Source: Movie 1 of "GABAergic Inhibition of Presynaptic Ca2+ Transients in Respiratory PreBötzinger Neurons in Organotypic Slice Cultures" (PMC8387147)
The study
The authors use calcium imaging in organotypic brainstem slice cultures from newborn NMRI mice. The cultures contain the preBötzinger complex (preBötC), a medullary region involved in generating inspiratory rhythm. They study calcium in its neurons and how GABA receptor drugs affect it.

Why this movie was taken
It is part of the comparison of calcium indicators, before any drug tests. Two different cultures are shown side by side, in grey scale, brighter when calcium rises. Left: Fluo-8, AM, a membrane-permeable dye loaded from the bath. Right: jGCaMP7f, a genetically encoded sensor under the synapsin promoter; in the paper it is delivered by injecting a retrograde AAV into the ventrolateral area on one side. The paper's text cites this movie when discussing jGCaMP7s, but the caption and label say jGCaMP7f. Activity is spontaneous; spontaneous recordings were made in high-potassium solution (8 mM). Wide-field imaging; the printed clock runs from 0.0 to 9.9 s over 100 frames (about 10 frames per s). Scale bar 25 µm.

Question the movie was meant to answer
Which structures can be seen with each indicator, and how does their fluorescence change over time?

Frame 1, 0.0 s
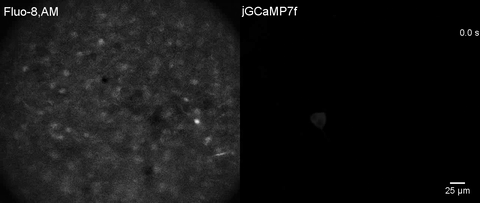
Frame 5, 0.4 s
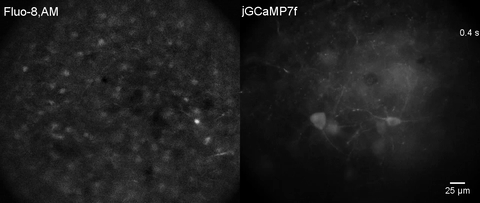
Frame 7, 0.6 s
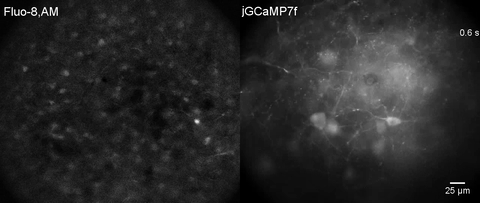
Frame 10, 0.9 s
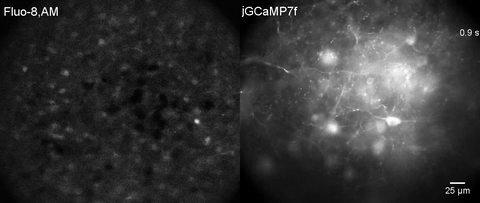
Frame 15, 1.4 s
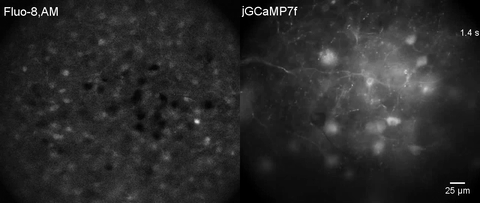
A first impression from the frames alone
One neuron cycles about every 2 s while its network bursts on alternate cycles. Seen: the large neuron is already rising at 0.0 s and restarts near 1.9, 3.9, 5.9, 7.9 and 9.9 s. Network bursts start only near 0.1, 4.3 and 8.0 s. In the cycles from 1.9 and 5.9 s no other labelled soma or neurite visibly rises. Known: preBötC slices can show weak burstlets in subsets of neurons without a full burst, and they are refractory after a burst. Inference: either a rhythm-generating subgroup is being followed 1:2 by a refractory network, or a pacemaker is loosely coupled to it. The skipped cycles began within about a second of a burst's end. Five completed cycles cannot establish a fixed ratio.

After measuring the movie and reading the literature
One neuron keeps time; its network skips beats
In ten seconds of one slice of breathing-rhythm tissue, one large neuron switched on about every two seconds, while the other labelled cells joined it in three of its five complete events, and its dendrite was seen to light up only in those three.

What would settle the cause cannot be done here: nothing was blocked, patched or stimulated, and the record is ten seconds of one neuron in one culture.

What is seen is clear. One large neuron has five complete calcium events and the start of a sixth. Their onsets, at 1.88, 3.92, 5.83, 7.86 and 9.85 s after one already in progress, are about two seconds apart. The other labelled cells burst from 0.14, 4.30 and 7.98 s, accompanying three of the five complete events, in alternation.

The main doubt was whether others rise weakly in the two solo events, because the display is clipped at black. Each solo event begins while the preceding burst is still decaying above that level, so a rise would bend the decay. I tested 14 other somata in the same windows as the neuron. In the first solo event none rises. In the second, most show a small positive value, falling within three frames, which continues the burst's tail; a small rise could hide there.

The dendrite adds something. It is visible at the start of three of three burst events and in neither solo event, even at a brighter soma. Its shadow against the glow, and clipping later, could hide a small signal.

I favour a neuron that bursts largely by itself, loosely coupled to the network. A simple clock fits its onsets with far less error than timing locked to the network's start or end (0.003 against at least 0.08 s²). That comparison rests on five onsets. Two things went against me. The length of the neuron's events during bursts depends on how glow is subtracted, so I no longer claim it is unchanged. The fall below the glow appears in two of three bursts. The main rival is a neuron active before and after each burst and inhibited between; three bursts cannot exclude it. A burstlet in unlabelled cells is also possible. That the network skips because it is refractory is plausible and untested.

The other movie cannot test this. The source paper shows population traces, burst-triggered averages and a neuron bursting 1:1, and calls the activity synchronized. The nearest known result is burstlets in subsets of neurons (PMC6964920); pacemakers seen after synaptic block (PMC4990420) and refractoriness (PMC5827754) are also known. What is left as new is one undrugged cell with regular events both with and without its network, and the soma-dendrite difference between them.

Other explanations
1. Neuron firing before and after the burst and inhibited in between (about 27%). For: it starts before 3 of 3 bursts, its signal falls during the burst peak, and it restarts near the end of 3 of 3. Dendritic calcium differs between the two kinds of event. Against: onsets fit a clock better than network locking (0.003 against 0.08-0.13 s²), and the second restart comes while the network is still ending. With three bursts it is not excluded.

2. Burstlet in unlabelled or out-of-focus cells, of which this neuron is the one visible member (about 17%). For: burstlets engage inconstant subsets, about 20% of inspiratory neurons (PMC6964920), and labelling is sparse. Zero of 14 others would be uncommon but possible. Small values at the start of solo 2 leave room for it. Against: no sustained rise in 14 somata; a dark dendrite fits poorly with summed synaptic input.

3. Chance alternation of two unrelated rhythms (about 5%). The neuron led 3 of 3 bursts, too few to exclude this.

4. Display, codec or splicing artefact (about 1%). The signal follows the soma outline and the solo events differ. The Fluo-8 half cycles near 2.1 s, but it is a different culture and its onsets (1.51, 3.63, 5.77, 8.10, 9.64 s) drift against the neuron's.

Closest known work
Nearest: PMC6964920 (opened). Burstlets without full bursts in inconstant subsets of preBötC neurons in acute slices. Same: some inspiratory neurons are active when no full burst follows. Differs: several neurons with field recording; no single-cell 2 s clock.

PMC4990420 (opened): embryonic preBötC pacemakers; short-burst type 0.79 s; cells cycle at unrelated frequencies after synaptic block but were synchronized before it. Differs: here one cell departs from the network without block.

PMC4974055 (opened): brainstem slice cultures; some cells keep calcium rhythms without synapses. Differs: no comparison of one cell with network bursts in the passages read.

PMC5827754 (opened): refractory period and failed bursts after light stimulation.

PMC6129845 (opened): activation order varies; no neuron led every cycle. PMC10105963 (opened): varied onset orders; no ectopic subnetwork bursts detected.

PMC9023056 and PMC10634953: abstracts only. Koshiya & Smith 1999, Kam 2013 and work on dendritic calcium before inspiratory bursts: leads, not opened.

Left as new: near-regular single-cell events with and without the network in an undrugged culture, plus a dendritic signal in 3 of 3 burst events and 0 of 2 solo events.

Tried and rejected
- Weak rises in other cells during solo events: same-window test in 14 somata. None in solo 1; in solo 2 only a falling tail of the burst, which could hide a small rise.
- Glow from the network producing the events: onsets unchanged at 0-100% subtraction.
- Equal on-phase length with and without a burst, claimed in my first draft: withdrawn, since burst values depend on the subtraction.
- My first dendrite trace: replaced, because three points were off the dendrite.
- Repeated or spliced frames: not found.
- Leakage from the Fluo-8 half: onsets drift from the neuron's by -0.4 to +0.2 s.
- A fixed 1:2 ratio: cannot be established from three bursts.

